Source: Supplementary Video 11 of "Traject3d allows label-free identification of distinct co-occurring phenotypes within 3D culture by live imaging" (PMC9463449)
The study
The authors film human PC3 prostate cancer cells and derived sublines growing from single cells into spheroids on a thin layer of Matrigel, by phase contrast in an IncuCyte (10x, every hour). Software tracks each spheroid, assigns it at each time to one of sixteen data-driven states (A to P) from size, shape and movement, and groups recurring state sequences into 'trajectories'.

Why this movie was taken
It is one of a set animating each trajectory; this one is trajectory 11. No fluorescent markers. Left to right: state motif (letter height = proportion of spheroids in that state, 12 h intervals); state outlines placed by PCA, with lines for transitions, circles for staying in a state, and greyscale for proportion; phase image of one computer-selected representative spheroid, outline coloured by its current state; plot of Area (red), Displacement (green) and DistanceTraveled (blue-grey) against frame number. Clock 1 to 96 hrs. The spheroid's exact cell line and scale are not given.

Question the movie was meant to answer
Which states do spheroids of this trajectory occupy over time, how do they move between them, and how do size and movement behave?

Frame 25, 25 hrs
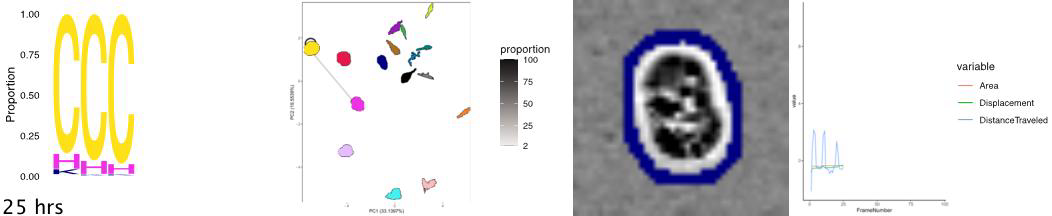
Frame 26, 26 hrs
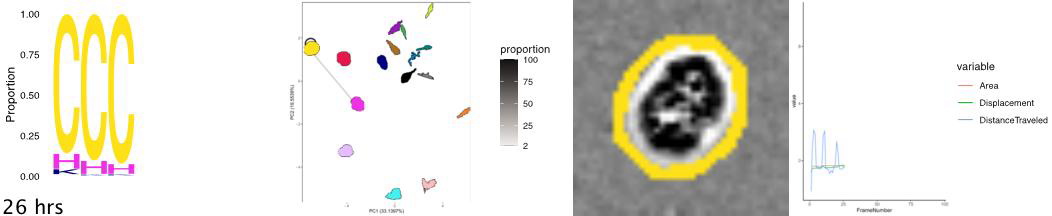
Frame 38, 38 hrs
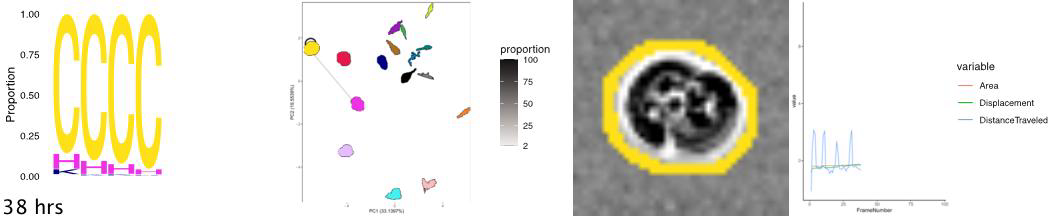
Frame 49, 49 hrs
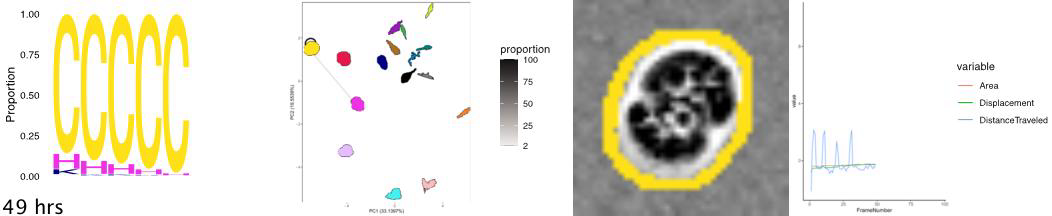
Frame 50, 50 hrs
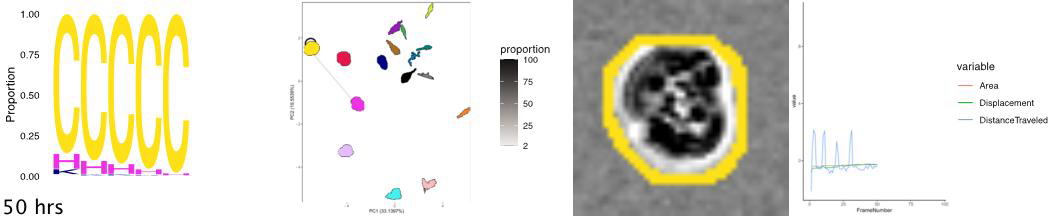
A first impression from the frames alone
A probable doublet turns rapidly, then slows or reverses. Frames: after the 25 h shape change the long axis and interior swing by roughly 80 degrees per hour, if always in one sense, to about 45 h. Steps are then smaller and apparently opposite, with both clefts moving together between 49 and 50 h. Knowledge: coherent rotation of small epithelial groups is documented, for example in mammary acini. Inference: such rotation in a cancer-derived doublet would need coordinated traction and a firm contact, and a reversal would imply repolarization of both cells. Hourly sampling permits faster or opposite turning. The crop may be re-centred and the movement plots appear to be group values, so absence of translation is not established for this individual.

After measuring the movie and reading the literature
One cancer-cell pair re-orients with striking regularity
In 1 of 5 comparable movies, a PC3-family cancer-cell pair on Matrigel re-oriented by a strikingly regular amount every hour for about 20 hours after a probable first division and then slowed, as a steadily turning body would, but hourly pictures cannot show which way it turned, how fast, or whether it reversed.

The decisive test, minute-scale imaging with labelled nuclei, cannot be run here, and the regular stepping did not repeat in 0 of 4 comparable movies. What follows concerns one spheroid.

A round PC3-family cell becomes a two-lobed body at 25 h: area rises from 4493 to 5691 px in one frame and aspect ratio reaches 1.64. A first division is the natural reading, inferred because nothing is labelled. From 25 to 45 h the long axis changes by nearly the same amount each hour. Twenty steps cluster at 100 degrees counter-clockwise, equivalently 80 clockwise (R=0.81; 0 of 5000 shuffles as regular), and the outline agrees. Image registration, which shares the elongated shape, peaks near -75 and +105 degrees. Background debris is unrotated and nearly still, so the body re-orients in place. Steps fall to about +35 degrees at 45-52 h and near zero at 52-59 h. This much is seen.

Steady turning of the pair is the best account at 25-35 h, where alternate-frame axes drift progressively. Three measurements count against it. At 35-45 h the axis is almost two-valued and a perpendicular toggle fits nearly as well. Step errors are anticorrelated. Lobe identity is matched far more weakly than during the slow phase, so lobes re-forming without circulating nuclei remain possible.

The claimed reversal is a choice of alias. Read counter-clockwise, rates are 104, 96, 93, 36 and 2 degrees/h, with no reversal. Read clockwise, the pair flips. Asymmetry weakly favours clockwise or about 280 counter-clockwise, in 16 of 20 pairs. Sense, rate and reversal stay open; traction, adhesion and repolarization are untested.

Trajectories 2, 3, 12 and 13 gave R of 0.04-0.33 at 25-48 h. Several are clearly two-lobed and re-orient strongly between frames, so faster or less steady turning is not excluded. The regularity, not necessarily the turning, is peculiar to this one.

The searched source text, supplement and reviews contain no description of rotation. Supplementary Fig 11A shows this spheroid every 12 h, which hides it. Supplementary Figs 9, 10 and 12 were read only as captions. The nearest paper opened models coherent angular motion and cites its occurrence in mammary acini; the cited experiments were not opened. What is left as new is one PC3-family example of a known kind of behaviour.

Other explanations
1. Random hourly re-orientation: rejected for this window (0 of 5000 shuffles); compatible with the four other movies. About 0.03 here.
2. Toggling between two perpendicular arrangements, or lobes re-forming: an exact toggle is excluded at 25-35 h because odd- and even-frame axes both drift (about 160 and 85 degrees); it fits 35-45 h and suits the anticorrelated steps. About 0.3 for 35-45 h.
3. Lobes changing shape without nuclei circulating: not excluded without labels, and the weak lobe-identity match allows it. About 0.25.
4. Camera or crop rotation, or drift: background unrotated, other movies lack it. Below 0.02.
5. Clockwise turning then reversal (first reader): one alias branch. About 0.35; the remainder is one-sense slowing or not resolvable.
6. Slowing tied to a second division: area 7560 to 8447 px over 45-47 h, about four lobes at 62 h. Timing only; no division was directly seen, and area is noisy.

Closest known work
Nearest paper opened: PMC4686989 (passages), a model of coherent angular motion under confinement. It states that such motion is documented in development of spherical mammary acini, citing Tanner 2012 (PMC3277511) and Wang 2013 (PMC3538193). Same: coherent turning of a small epithelial group; cell division and cell-cell contacts named as influences. Differs: 2D sheet model, not a prostate cancer pair.
Not opened: PMC3277511 and PMC3538193 (titles in that reference list only; whether they cover two-cell stages or malignant cells was not checked). Abstract openings only: PMC10039078 (rotating spherical tissues), PMC12387757 (clockwise nuclear rotation in isolated carcinoma-line cells), PMC8491951 (MDA-MB-231 crawling doublets), PMC2364090 (PC-3 in Matrigel).
Left as new: only a single PC3-family example with a measured step regularity. No paper on rotating PC3 pairs was found, but the searches cover titles and abstracts only.

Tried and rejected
Camera or crop rotation: rejected. Random re-orientation: rejected by shuffling for this window. Exact two-axis toggle: rejected for 25-35 h, not for 35-45 h. Sense of rotation: raw texture correlation favoured CW, but fixed lighting could bias it; with the mean pattern removed, odd harmonics and a non-adjacent null, support was weak, 16 of 20 against 4 of 20. Constant-rate windows in other movies (trajectory 13, 51-64 h, p=0.0025; trajectory 3, 59-72 h, about 10 degrees/h, 0 of 800 shuffles) came from scanning many windows at later, rounder stages and are reported but not counted as repeats; the second may be real slow turning.

